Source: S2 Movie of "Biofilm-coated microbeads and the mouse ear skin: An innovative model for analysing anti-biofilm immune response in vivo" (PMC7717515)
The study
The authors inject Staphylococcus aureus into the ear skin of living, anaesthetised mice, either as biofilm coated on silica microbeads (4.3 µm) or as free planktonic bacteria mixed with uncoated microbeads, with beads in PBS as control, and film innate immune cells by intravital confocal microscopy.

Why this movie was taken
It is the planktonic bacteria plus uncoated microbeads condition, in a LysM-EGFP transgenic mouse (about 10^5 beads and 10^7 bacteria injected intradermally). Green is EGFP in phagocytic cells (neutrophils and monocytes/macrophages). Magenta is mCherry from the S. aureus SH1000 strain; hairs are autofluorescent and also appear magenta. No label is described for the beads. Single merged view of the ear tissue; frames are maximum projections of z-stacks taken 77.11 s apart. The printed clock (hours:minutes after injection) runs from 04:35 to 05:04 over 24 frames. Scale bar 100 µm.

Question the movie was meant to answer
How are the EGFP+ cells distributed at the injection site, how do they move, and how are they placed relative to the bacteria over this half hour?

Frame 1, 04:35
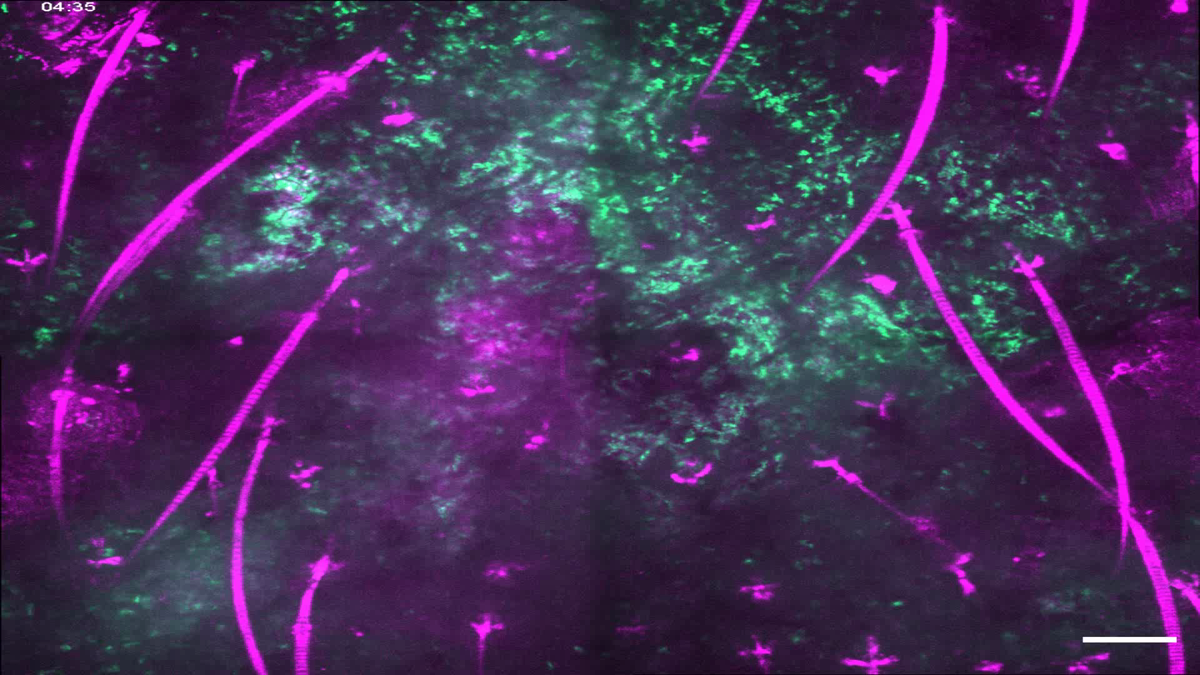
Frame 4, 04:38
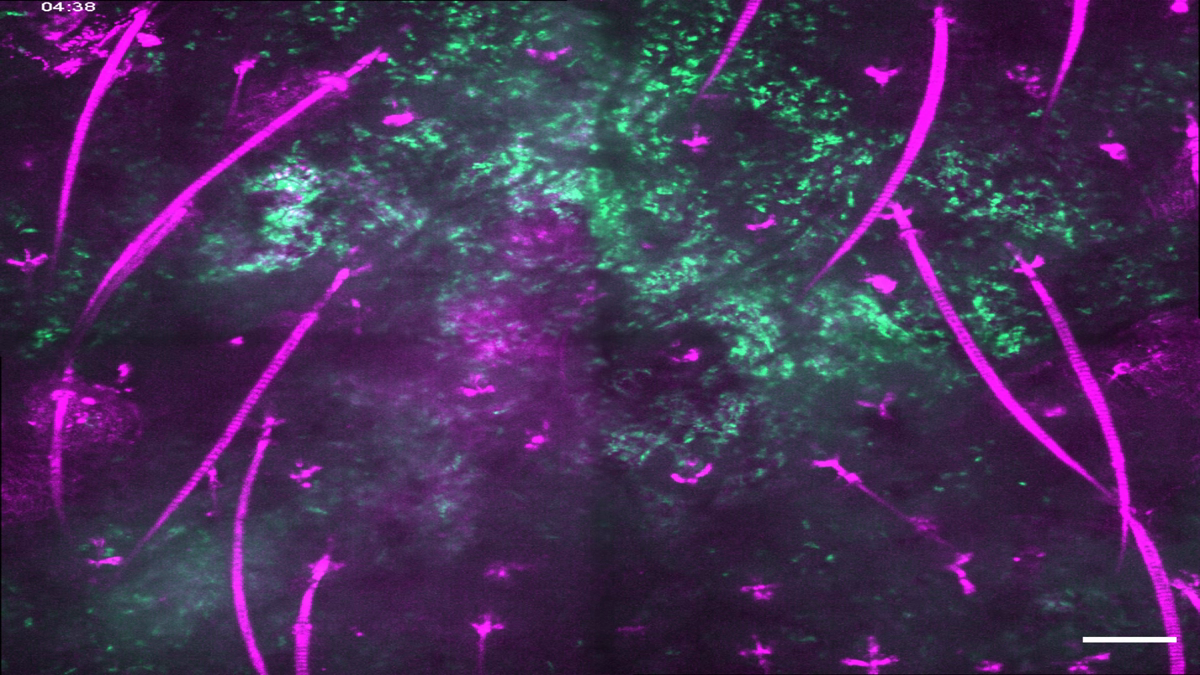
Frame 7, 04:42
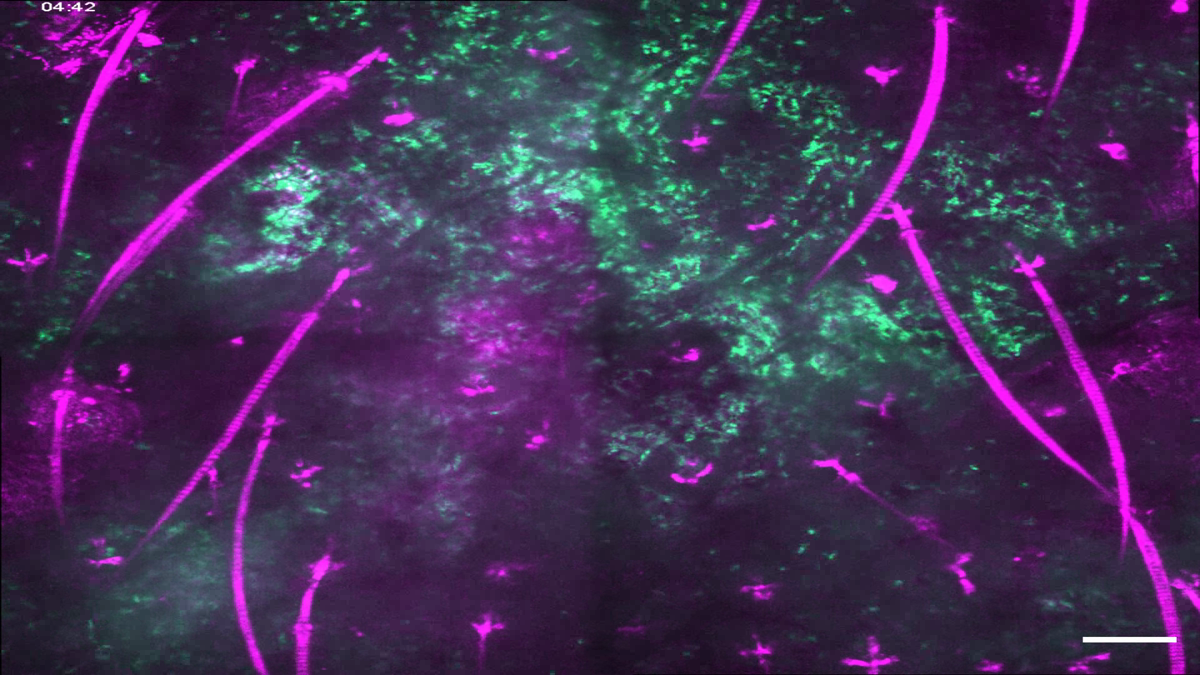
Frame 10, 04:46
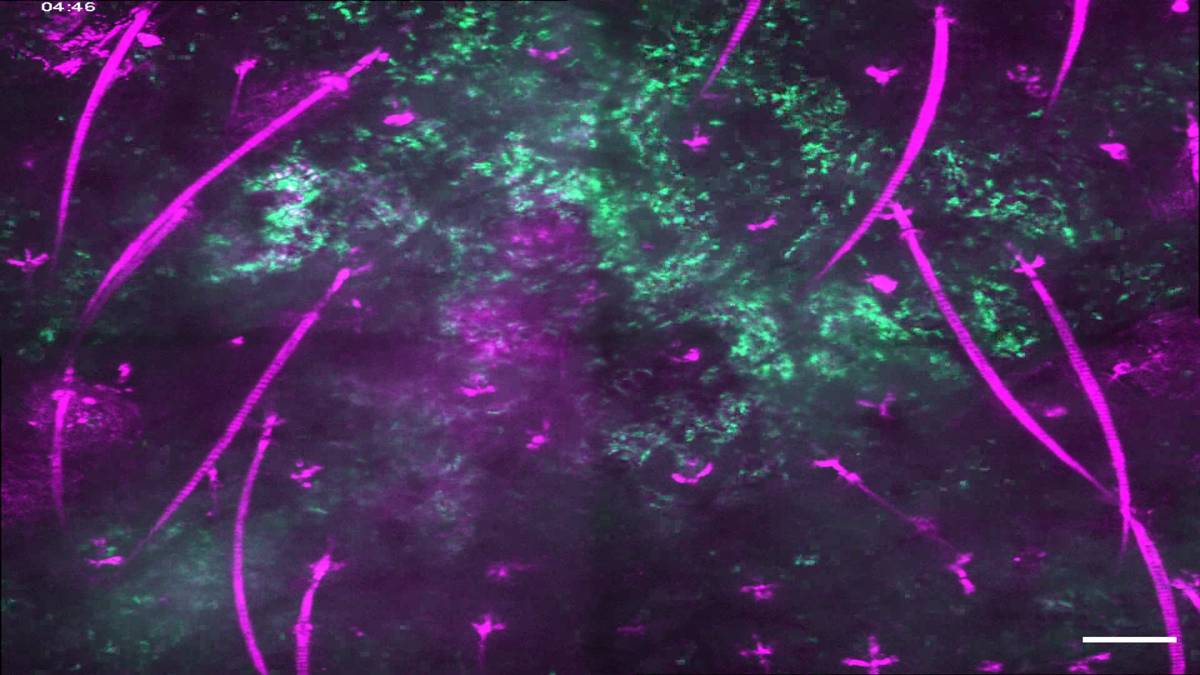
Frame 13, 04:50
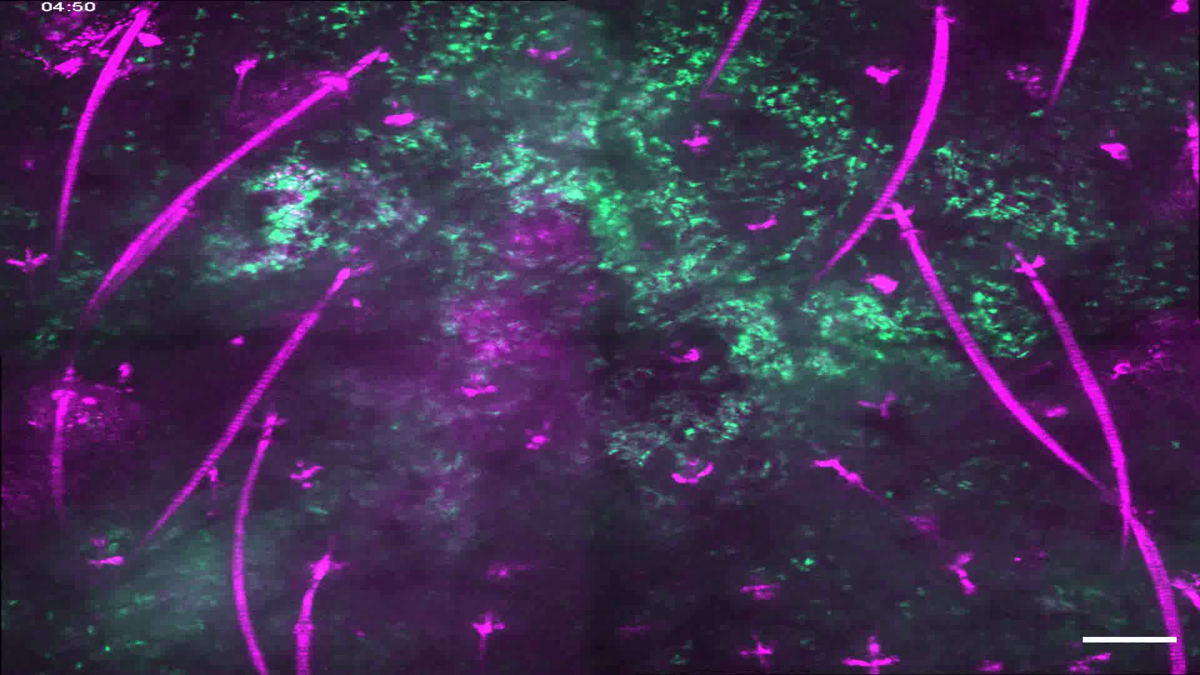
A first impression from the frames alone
Nearly stationary phagocyte cluster holds many discrete mCherry bodies away from the main bacterial deposit. Seen: the cluster keeps its outline and much of its fine arrangement for the half hour, and discrete mCherry bodies lie among its EGFP+ cells, unlike the diffuse haze elsewhere. Earlier notes put them at about 6 µm across. Inference: planktonic bacteria may have been packaged here into aggregates, bead-attached clumps or phagocyte cargo, giving a second bacterial niche with a different physical state from the haze. That size is close to a 4.3 µm bead plus a thin bacterial coat, so early colonisation of nominally uncoated beads is an untested possibility that would blur the planktonic versus biofilm comparison. Known: phagocytes in this ear model slow on contact with S. aureus, so contact could explain the arrest.

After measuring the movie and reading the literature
Stalled immune cell cluster with compact bacterial spots
In one film of infected mouse ear skin, a packed group of immune cells barely moves for half an hour and has about twenty compact spots of bacterial colour among its cells; whether these are inside cells is untested, and their size says nothing about bacteria-coated beads.

First, what could not be shown. Whether the bodies are inside cells needs single z-planes, which do not exist here. The substitute test came out mixed: bodies sit on local EGFP peaks by raw red (13/16, 14/18, 14/19; p 0.002 or lower), but after green bleed is subtracted only 9/16, 11/17 and 12/22 do (p 0.02, 0.12, 0.08). No matched control with unlabelled bacteria exists.

What is seen, in one cluster of one movie: a packed group of EGFP+ phagocytes, roughly 300 um from the main haze (inferred from positions), holds 15-24 compact magenta bodies per frame. Of 16 in frame 1, 9-11 are followed through all 24 frames, moving 0-8.5 um net. EGFP peaks in the patch move 0.13 um/min. The same tracker loses all 72 peaks in the loose arc, so it can report motion. The bodies survive bleed subtraction.

Two contrasts drawn by the first reader are weaker than stated. Other dense EGFP zones are also fairly static (correlation 0.58-0.80 against 0.81-0.83). Bodies also occur, more sparsely, in the upper-middle zone, and some red texture in the haze persists too.

The bead-size argument fails. The file is squeezed about 1.8-fold vertically: clock 53x9 px against 40x12 in S1, and the field is square in Fig 5A. Corrected, bodies measure about 7 x 9-10 um, as do EGFP cells, and a rough simulation makes any object up to 8 um look about 4-7 um wide.

The best account is ordinary: phagocytes slowed in contact with S. aureus, with bacteria inside or packed between them. Contact as the cause of arrest is the paper's population result (Fig 6C), not tested in this cluster. Neutrophil uptake at 3-4 h in mouse ear is filmed elsewhere (PMC6450975). In the bead-only movie the dense EGFP box has 1-4 such peaks in 14000 px against 16-22 in 6200 px here, at unmatched display.

The source paper nearly says this: five 'cell-bacteria contact' arrowheads sit on this cluster at start and end, and the discussion invokes phagocytosis of bacteria 'adherent or not to microbeads'. It also reports 5.5% bacteria-positive beads in the planktonic mix (Fig 2C). New is only the description that the signal here is compact and static. Observation confirmed; contact plausible; cargo against aggregate undecided; bead colonisation unsupported but not excluded.

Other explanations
1) Mainly extracellular aggregates among the cells, about 30% (part of the 85% above). For: after bleed subtraction 7/16, 6/17 and 10/22 bodies are not on a local EGFP peak. Against: most still lie in green above the box median (12/16, 14/17, 18/22), which only says they lie within the cell mass. 
2) Bacteria on nominally uncoated beads as the main account, about 6%. For: 5.5% of beads in the fresh planktonic mix are mCherry+ (Fig 2C). Against: size cannot identify beads; no bead signal exists in the film. Not excluded. 
3) Follicle or gland autofluorescence, about 7%. For: hairs and granular glands are magenta here; no unlabelled-bacteria control. Against: bodies follow the EGFP cluster's outline; few such peaks in the S1 cluster, at unmatched display. 
4) Bleed-through or compression, about 2%: excluded by subtraction, persistence and presence in printed Fig 5A/B.

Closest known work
Nearest: PMC7717515 (source, opened): same cluster arrowed as contact, slowing on contact plotted. PMC6450975 (opened): two-photon film of neutrophils taking up S. aureus in mouse ear at 3-4 h, a fraction of bacteria inside neutrophils at 3 h, most at 16 h; no beads, no static cluster. PMC6990489 (passages): same ear model without beads, many contacts with planktonic bacteria, contact slows cells. PMC8435793 (passages): same strain and ear, neutrophils holding bacteria ex vivo at 24 and 48 h. Left as new: only the description that in this one cluster the bacterial signal is compact and stays put for half an hour.

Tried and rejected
Isotropic pixels: rejected (squeezed file). Bead identification by size: rejected. Colocalisation as proof of cargo: rejected after bleed subtraction. 'Only this cluster is stationary': rejected. 'Bodies only here': rejected. Whole-frame peak counts in S1/S3: contaminated by hairs, clock and scale bar, so hand boxes used, still unmatched in display. Low-threshold comparison with S1: uninformative (similar counts). Rise in body number: not used. Haze red mean fell 110 to 92 while 98th-percentile red in the cluster went 188 to 193: bleaching or clearance could differ, but saturation makes this unreliable.

